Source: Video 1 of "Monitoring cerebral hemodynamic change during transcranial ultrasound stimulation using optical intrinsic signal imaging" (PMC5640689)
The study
The authors image the cortex of awake, head-fixed female BALB/c mice through an intact-skull window while applying pulsed 425 kHz ultrasound. They compare three pulse repetition frequencies (PRF: 375, 750, 1500 Hz) at equal acoustic intensity, plus sham.

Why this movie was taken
It shows the PRF 1500 Hz condition in a representative mouse. Reflected light at 465 and 560 nm (33 Hz each) was converted to concentration change of oxygenated (HbO, left panel) and deoxygenated hemoglobin (RHb, right panel), low-pass filtered at 1 Hz; the methods average 25 trials per condition. Colours are computed, not fluorescence: green is zero, yellow to red an increase, cyan to blue a decrease (HbO ±2.7 µM, RHb ±2.2 µM). The black dot is bregma (as in the matching figure). The transducer was on the right side of the head, aimed towards bregma. The printed clock runs from -1.98 to 14.90 s; ultrasound is on from 0 to 5 s (ten 200 ms trains at 2 Hz). Scale bar 1 mm.

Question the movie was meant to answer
Do HbO and RHb change across the cortex around ultrasound stimulation, and if so when, where and in which direction?

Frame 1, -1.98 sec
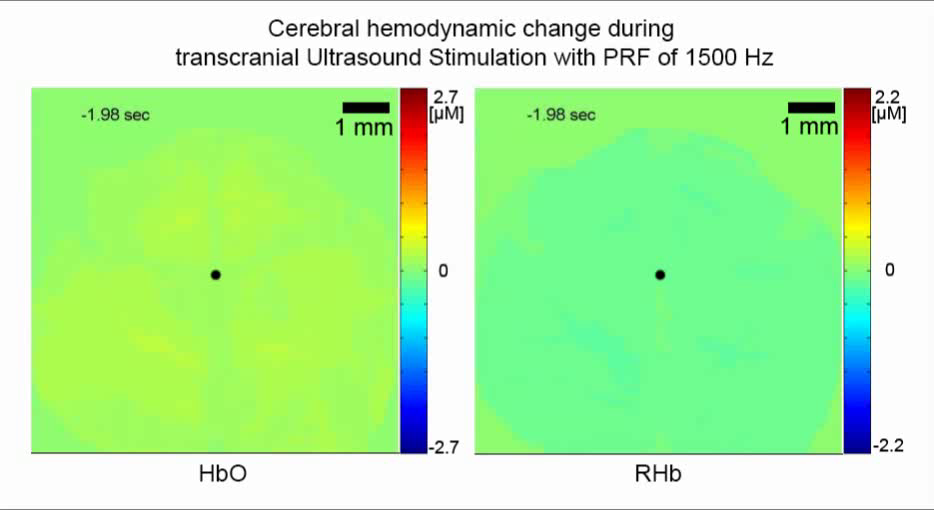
The system is the dorsal cortex of an awake mouse and the blood that supplies it. Pial arteries and penetrating arterioles feed a capillary bed that drains through veins to the sagittal sinus along the midline. When neurons become active, they and neighbouring astrocytes and interneurons signal to arteriolar smooth muscle and capillary pericytes, which relax. In sensory cortex, the resulting inflow usually exceeds the extra oxygen consumed, so HbO rises while RHb is washed out. The experiment asks whether ultrasound aimed towards bregma from the right evokes such a response. These maps report blood oxygenation and volume, so they can show neural activity only indirectly.

Two seconds before the first train, the cortex is near its resting state. HbO sits only 0.1-0.2 µM above zero, in both hemispheres behind bregma and in paired frontal patches, and about half as much along the midline. RHb is lower by a similar amount almost everywhere, so total hemoglobin is close to baseline. This weak, roughly bilateral offset cannot be caused by the train that is still to come. It probably reflects spontaneous vasomotion or arousal-related flow left after averaging, a carry-over from the preceding trial, or the choice of baseline, and sets the background against which any later response must be judged.

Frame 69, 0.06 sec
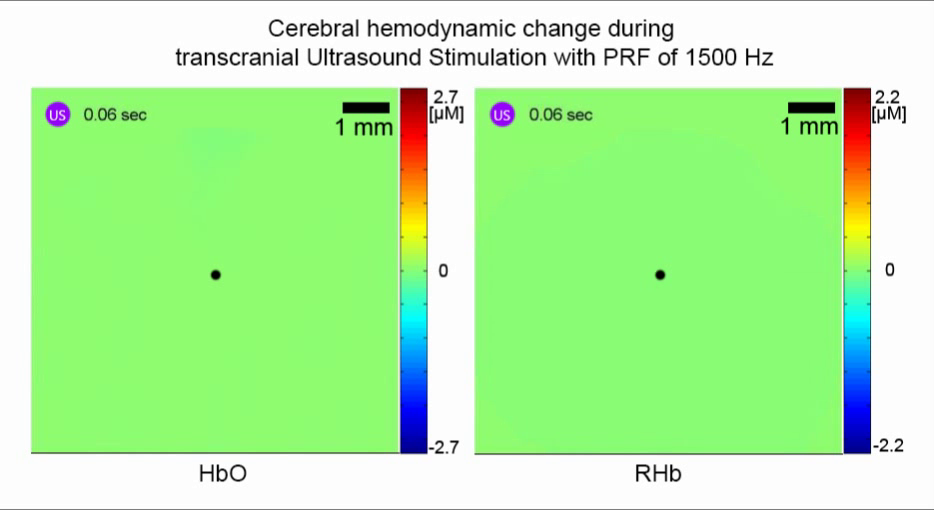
The cortical blood drifts back to its reference level before the ultrasound begins. The small HbO excess fades in both hemispheres and is essentially gone by about 0.6 s before onset, while the RHb deficit shrinks alongside it and settles slightly later. These opposite changes fit a slight surplus of inflow subsiding, probably the falling phase of a slow vasomotor or arousal-related fluctuation, or the tail of recovery from the preceding trial. The near-perfect flatness across vessels and tissue also suggests that concentrations are referenced to this period just before onset, so zero here does not mean that flow or metabolism has stopped varying.

At 0.06 s the first train has barely begun. A very faint HbO dip sits at the anterior midline, well ahead of bregma, without a clear RHb partner. Evoked arteriolar dilation usually takes several hundred milliseconds to appear, and the 1 Hz filter can blur timing, so this is not yet evidence of a response.

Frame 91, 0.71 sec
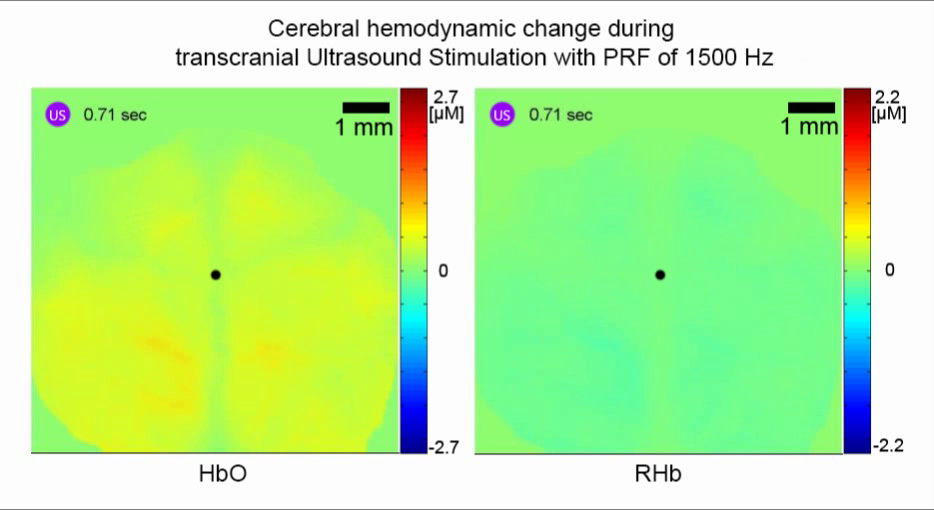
The cortical arterioles are now probably dilating, delivering more oxygenated blood than the tissue extracts. HbO is faintly above zero by about 0.3 s and accelerates to roughly 0.3-0.5 µM by 0.71 s. RHb falls visibly only from about 0.5-0.6 s and by less, as expected if fresh blood fills arterioles first and then washes deoxygenated blood out of capillaries and veins. No clear preceding RHb rise is seen, so there is no sign of an early surge in oxygen consumption. The HbO rise starts before the second train at 0.5 s, although the filter blurs exact onset.

The response covers both hemispheres, strongest in paired foci about 1.5 mm behind bregma and 1.2-1.3 mm from the midline, with paired frontal patches. Retrosplenial cortex is usually targeted nearer the midline, 0.5 mm lateral at this level (PMC13313688), so the foci probably lie over parietal and medial somatosensory cortex. The midline rises at the same time but by only about half as much. Such near-symmetry from a one-sided transducer could reflect a broad acoustic field or bilateral circuits, but equally arousal, a blood-pressure change or hearing the pulses; in hearing rodents, ultrasound can activate both hemispheres through the ear (PMC10690554).

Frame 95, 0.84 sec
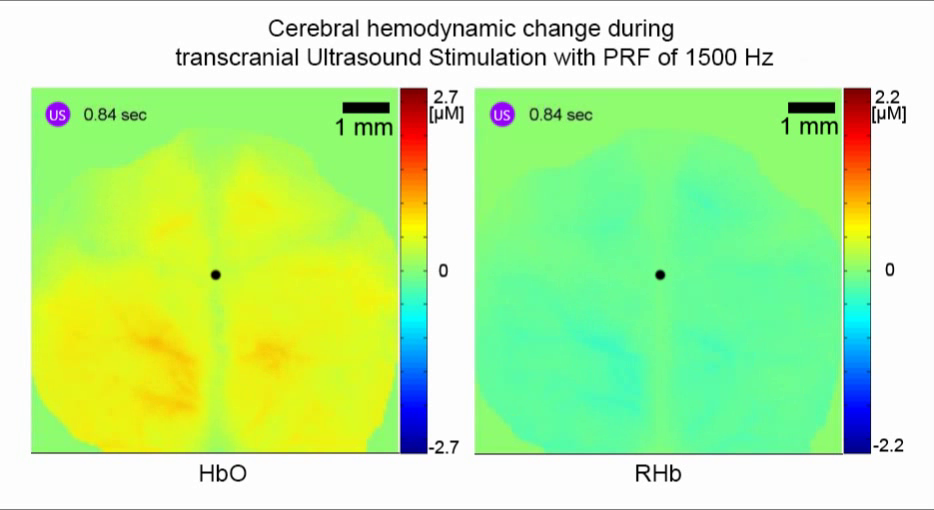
Arteriolar inflow keeps outpacing oxygen extraction, and the response grows steadily in place rather than spreading as a front. HbO reaches about 0.5 µM across much of the posterior cortex and roughly 0.9 µM in its medial foci. The rise continues after the second train ends at 0.7 s, as expected if smooth muscle relaxation outlasts each burst, although the filter would also smooth any pulse-by-pulse steps.

The posterior foci now resolve into thin branches, clearest in the hemisphere opposite the transducer, with a compact, streaked partner on the near side. These are probably pial vessels and their surrounding tissue. RHb falls by roughly 0.2-0.3 µM along the same far-side branches and in the frontal patches. This favours washout of venous or capillary blood over pure arterial filling, but two-wavelength unmixing cannot settle the vessel type. Lateral cortex at the level of bregma keeps pace with the posterior tissue, whereas the midline and the anterolateral edges change weakly. The far-side emphasis argues against a response confined beneath the transducer, but does not separate direct from auditory or arousal effects.

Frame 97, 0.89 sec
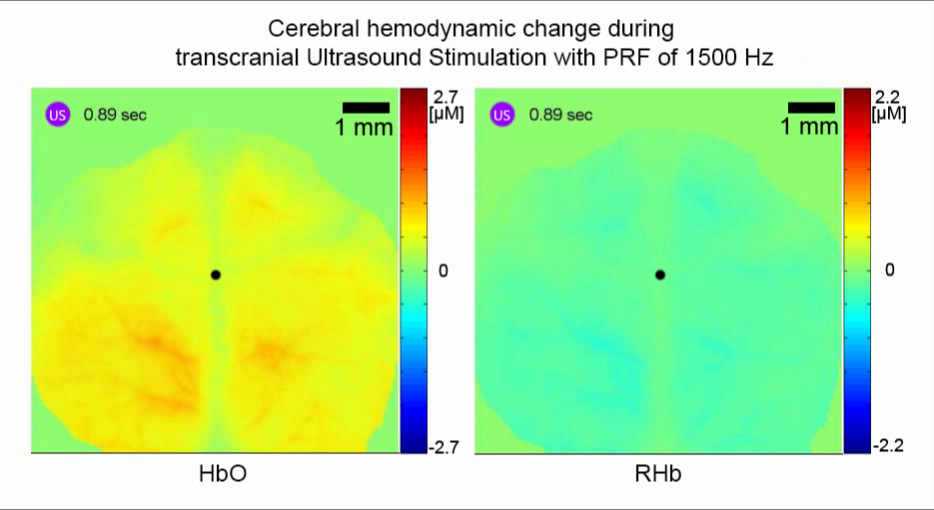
Blood volume is building in the cortex as well as oxygenation. In the posterior medial foci HbO has edged up to about 1.0 µM while RHb has fallen to only about -0.4 µM, so total hemoglobin must be rising. That fits dilated arterioles holding more blood as faster flow dilutes deoxygenated blood downstream.

Only 0.05 s has passed, so the gain is small, but it is steady and occurs in the same places. It comes in the pause between the second and third trains, so the vessels are still responding to earlier input, though the 1 Hz filter would hide any finer steps.

The branches sharpen on both sides: the far-side ones extend laterally, and a thin oblique branch shows behind the near-side focus. Blood in and around surface vessels is therefore changing more than the tissue between them, so the branching pattern probably maps vascular anatomy rather than where neurons are most active. The midline still changes less than half as much as the cortex beside it.

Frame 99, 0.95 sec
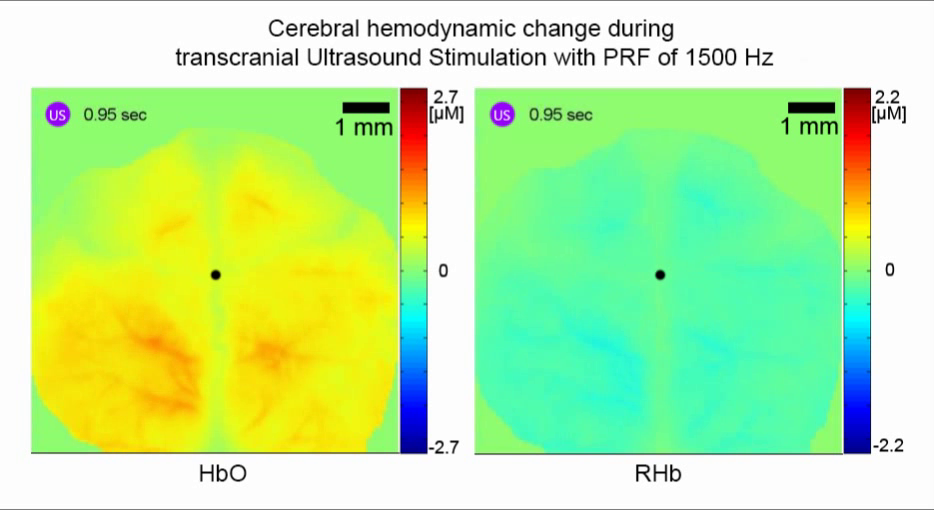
The cortex keeps filling with oxygenated blood, with no sign yet of levelling off. HbO in the medial foci behind bregma has crept up to about 1.0-1.1 µM, and RHb has deepened slightly along the same branches, so inflow still exceeds oxygen extraction. The third train has not begun, so this gain still belongs to vessel relaxation set off earlier.

The near-side hemisphere is now showing washout more clearly: RHb falls along thin lateral streaks at the level of bregma and beside the posterior focus, where HbO is also raised. Paired opposite changes in single vessels suggest veins or mixed vessel-and-tissue signal, since arterial blood has little RHb to lose.

The posterior midline is rising too, but has stayed at about 0.4-0.5 of its flanks since 0.7 s. A sinus filling late would start behind and catch up; a constant fraction instead suggests a signal muted by the suture or by the large, strongly absorbing sinus.

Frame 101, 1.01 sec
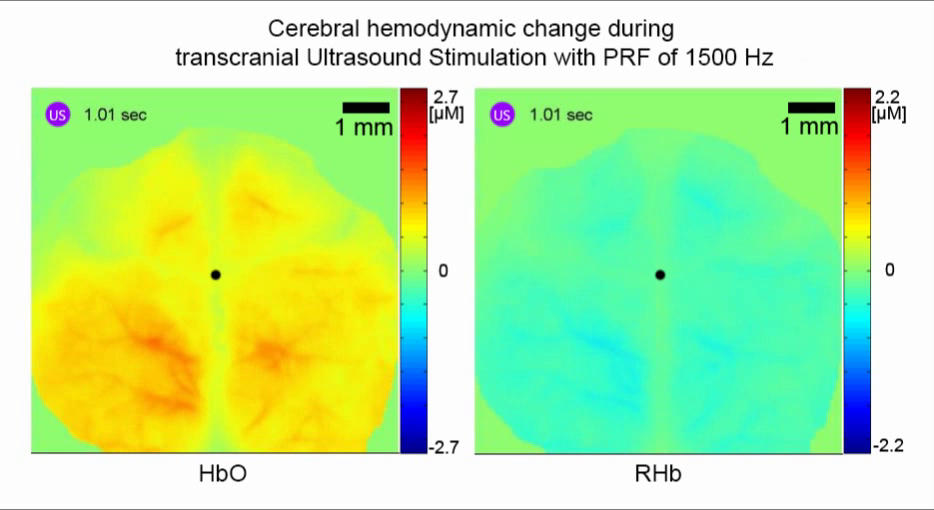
The arterioles are still delivering more oxygen than the cortex consumes. HbO climbs smoothly to about 1.2 µM in the far-side medial focus behind bregma, and RHb eases down to about -0.5 µM along the same branches. The third train has only just begun at 1.0 s, far too recently for the vessels to respond to it, so this gain still reflects the first two trains.

The tissue between the posterior branches is also filling, so the capillary bed probably shares in the response. Lateral cortex at the level of bregma takes part fully, with HbO near 0.6 µM on both sides; only the anterolateral edges stay weak, at roughly 0.15-0.3 µM, and they rise together with the rest. The sloping skull edge could weaken the signal there, so this pattern does not argue against a global drive such as a blood-pressure rise.

A band of weaker HbO change curves sideways from bregma on both sides, joining the muted midline. This matches the coronal and sagittal sutures, so the split between frontal and posterior foci may partly be an effect of imaging through bone.

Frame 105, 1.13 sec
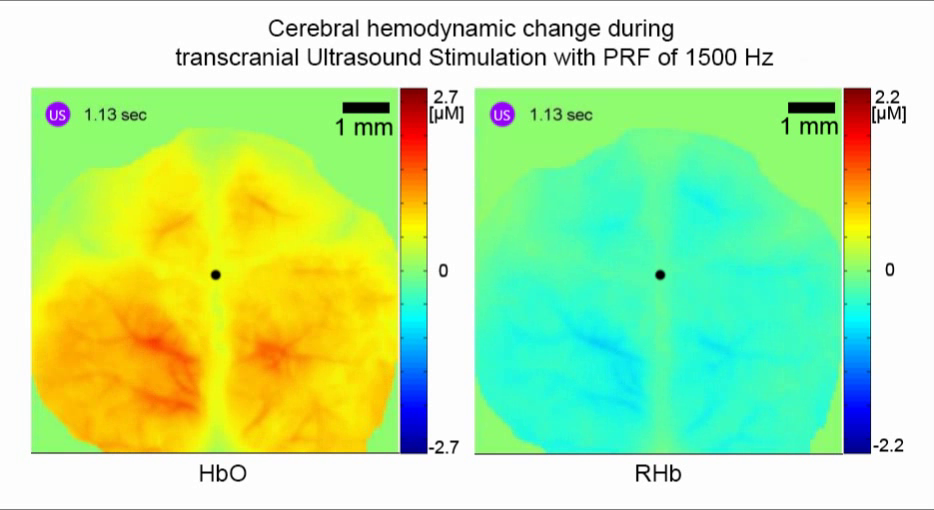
Arteriolar dilation is still building, so the cortex gains oxygenated blood faster than it consumes oxygen. HbO rises without a step, to roughly 1.6 µM in the far-side medial focus and 1.4 µM in its near-side partner. RHb deepens to about -0.8 µM along the strongest far-side branches. The HbO gain remains about twice the RHb loss, so total hemoglobin is still increasing. The third train is now on, but this smooth rise probably continues the response to the first two.

Washout is broadening: RHb is now about -0.4 to -0.5 µM across much of the posterior tissue between branches, supporting capillary participation. The far-side branches converge toward the midline, as veins draining to the sagittal sinus would. With their marked RHb loss, this favours a venous contribution, though anterior cerebral artery branches also lie medially.

The pattern intensifies in place on both sides, arguing against slow outward spread from one site but leaving the trigger unresolved.

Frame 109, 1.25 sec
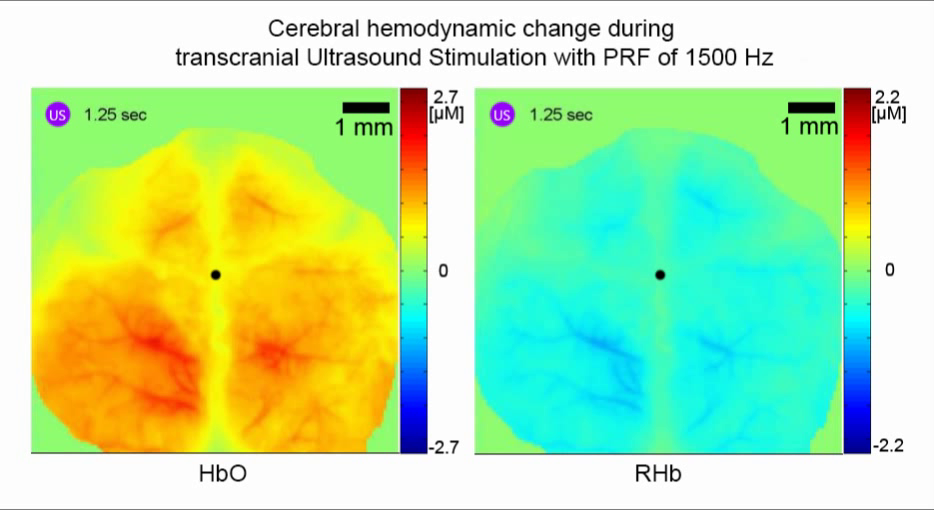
The vessels are still relaxing, and washout of deoxygenated blood is becoming as clear as the gain in oxygenated blood. RHb falls to about -0.9 µM along the main far-side branch and about -0.5 µM in much of the posterior tissue. HbO meanwhile reaches roughly 1.7 µM in the far-side medial focus, and its near-side partner is close behind. HbO still gains more than RHb loses, so blood volume keeps rising, with faster flow probably leaving less time for oxygen extraction. The third train ends at 1.2 s without a visible step.

The near-side RHb loss now resolves into several branches meeting at a node lateral to the midline. That layout does not plainly point to the sagittal sinus, so the venous interpretation remains stronger on the far side. The midline loses only about half as much RHb as its flanks (-0.3 against -0.6 µM), a fraction that has hardly changed since the loss began. This again suggests a masked signal there rather than oxygen-richer blood arriving late.

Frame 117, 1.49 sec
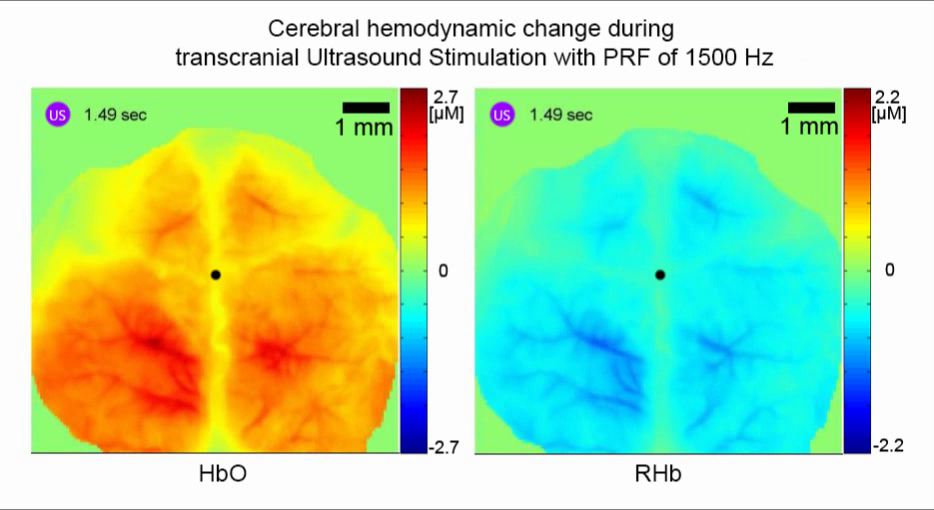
Oxygenated blood is now clearing deoxygenated hemoglobin from the cortex almost as fast as HbO accumulates. RHb deepens to about -1.3 µM along the main far-side branch and -0.7 µM in much of the posterior tissue, while HbO reaches roughly 2.1 µM in the far-side focus. Total hemoglobin is still above baseline, but these estimates suggest its rise is slowing there. Probably arteriolar filling came first, and faster flow through capillaries and veins now dominates. All this occurs between the third and fourth trains, without a pause in the response.

RHb loss also spreads as a halo with fine offshoots around the far-side branch, suggesting that small venules and capillaries are involved, though scattered light would blur a vessel similarly. Far-side posterior HbO increasingly exceeds the near side, so the response is bilateral but unequal; vascular anatomy or skull optics could contribute.

The midline's weak strip behind bregma is wavy, like an interlocking suture, favouring bone masking over delayed sinus filling.

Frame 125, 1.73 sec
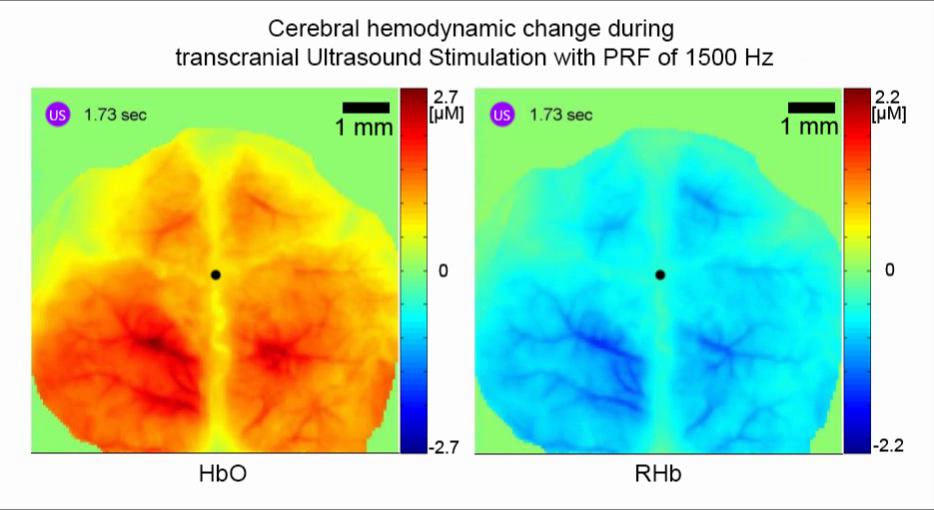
Arteriolar inflow still exceeds oxygen use, but the balance is shifting from filling the cortex with blood to washing out deoxygenated hemoglobin. HbO gains are now modest, about 10% almost everywhere, reaching roughly 2.4 µM in the core of the far-side focus. RHb keeps deepening in all these regions by a larger fraction, to about -1.4 µM along the main far-side branch and -0.7 to -0.9 µM in posterior tissue. The two changes now cancel over much of the cortex, so total hemoglobin has levelled off there since about 1.5 s while oxygenation still improves; only the posterior foci go on filling slightly. The arterioles may be nearing full dilation for this input, while venous blood is still being replaced.

The fourth train (1.5-1.7 s) adds no visible step, consistent with slow vessels summing repeated bursts, although the filter would hide one. Far-side posterior tissue continues to gain HbO laterally as well as along its branches, so the hemispheric inequality persists. That still does not identify the trigger.

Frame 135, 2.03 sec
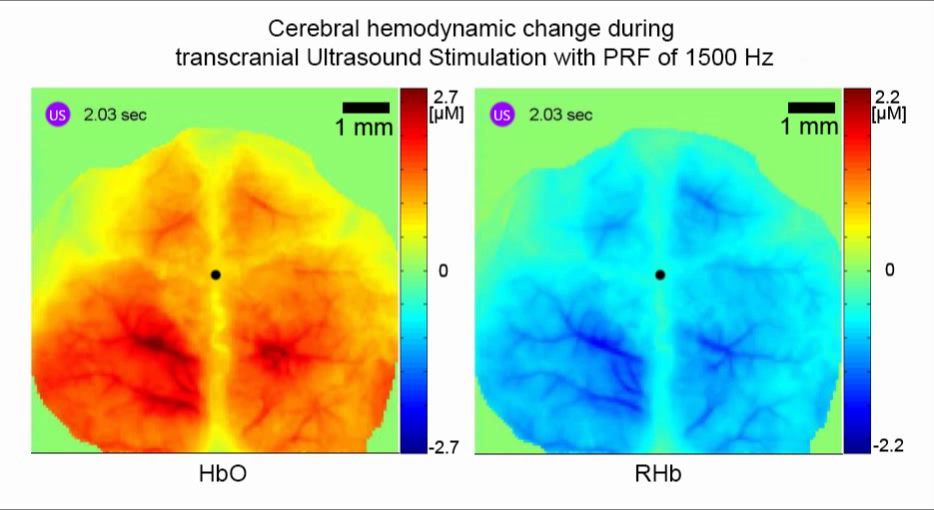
The cortex is approaching a plateau in oxygenated blood, while deoxygenated hemoglobin is still being cleared. HbO creeps up to about 2.5-2.6 µM in the core of the far-side focus and slightly along its branches, but barely changes in the frontal patches and across much of the near-side posterior cortex. Lateral cortex at the level of bregma has already turned: HbO there peaked near 0.9 µM at about 1.7 s and is now slipping on both sides. RHb keeps falling in all these regions, to about -1.6 µM along the main far-side branch and roughly -1 µM in far-side posterior tissue.

Where HbO is flat and RHb still falls, total hemoglobin must be slightly past its peak. Arteriolar dilation has therefore probably stopped increasing there, while oxygen-richer blood continues to replace blood in capillaries and venules downstream. This supports the earlier shift from filling to washout, with the lateral vessels leading.

This slowing comes before the fifth train has had time to act, with stimulation due to continue. Vessels may be near their limit for this input, neural drive may be adapting, or an initial arousal or auditory reaction may be fading.

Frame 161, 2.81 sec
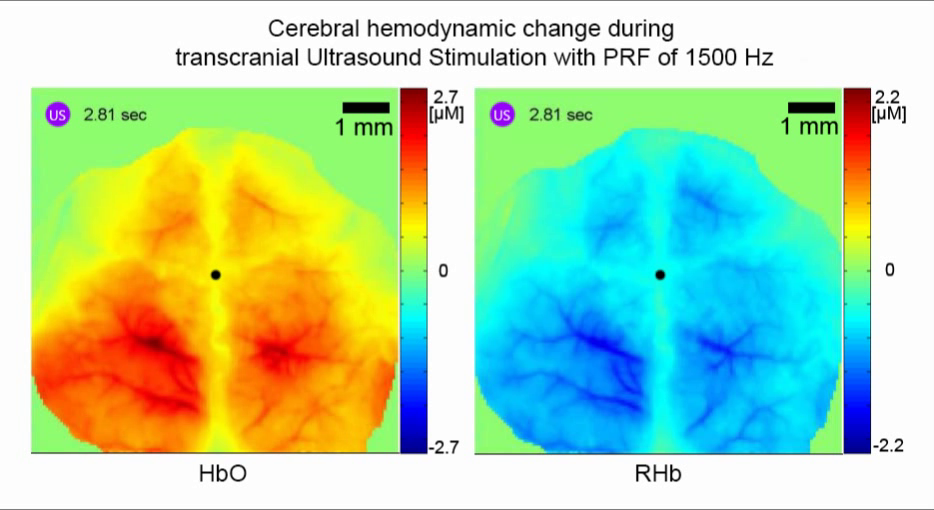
The cortex passes its peak of oxygenated blood and goes on losing volume while ultrasound is still on. HbO turns down at about 2.0 s in the frontal patches and most tissue, and at about 2.2 s in the posterior foci. The loss is steepest in lateral cortex at the level of bregma, where nearly half the gain is gone, and clear in the frontal patches and the tissue between posterior branches, while the far-side core stays near 2.5 µM. RHb deepens slightly further to about 2.5 s and then largely holds, with the main far-side branch near -1.8 µM.

Because HbO falls without a matching RHb rise, total hemoglobin must be declining. Greater oxygen consumption alone would have raised RHb, so arterioles are probably starting to re-constrict while capillaries and venules still carry oxygen-rich blood.

This decline weakens my earlier idea that vessels were simply near their limit, which would predict a sustained plateau. With the fifth and sixth trains failing to maintain HbO, adaptation of neural drive, or a transient auditory or arousal reaction to onset, becomes more plausible.

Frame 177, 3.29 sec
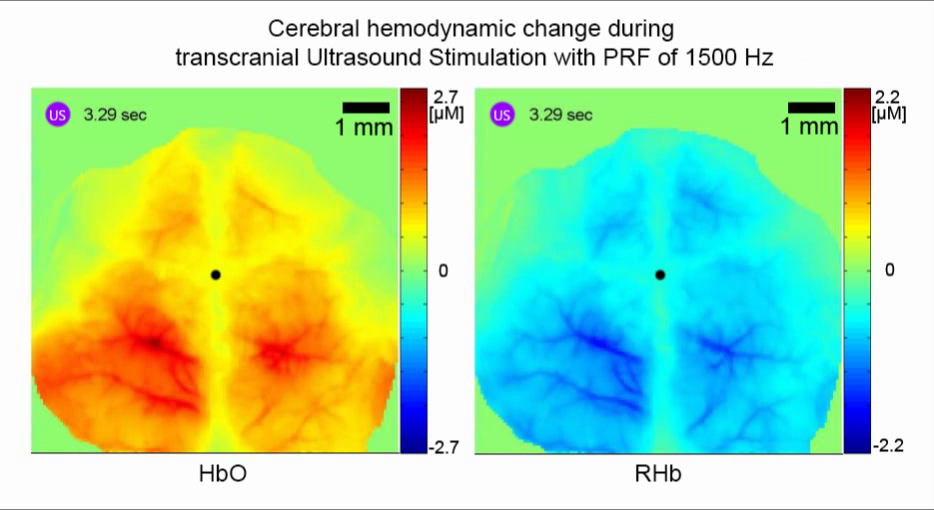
The cortex has moved from losing volume to losing its oxygen surplus as well: RHb is now climbing back as HbO keeps falling. HbO eases by about 15% in the frontal patches and around bregma and by nearly 10% in the posterior foci, where the far-side core slips from about 2.45 to 2.25 µM. RHb deficits shallow by roughly the same tenth everywhere, about 0.1 µM in tissue and 0.2 µM along the main far-side branch.

HbO turned down first and RHb followed roughly half a second later, mirroring the order at onset. That fits arterioles re-constricting, then slower capillary and venous flow allowing more oxygen extraction per pass. Continued oxygen use with falling inflow is enough to explain this, although a change in consumption cannot be excluded.

The posterior foci stand out more because HbO fades faster elsewhere, above all in lateral cortex at the level of bregma. The difference is regional: branches and the tissue beside them on the far side recover alike, so vessel size is not obviously what sets the pace. The seventh train (3.0-3.2 s) brings no visible rebound, further supporting adaptation or an onset-linked trigger.

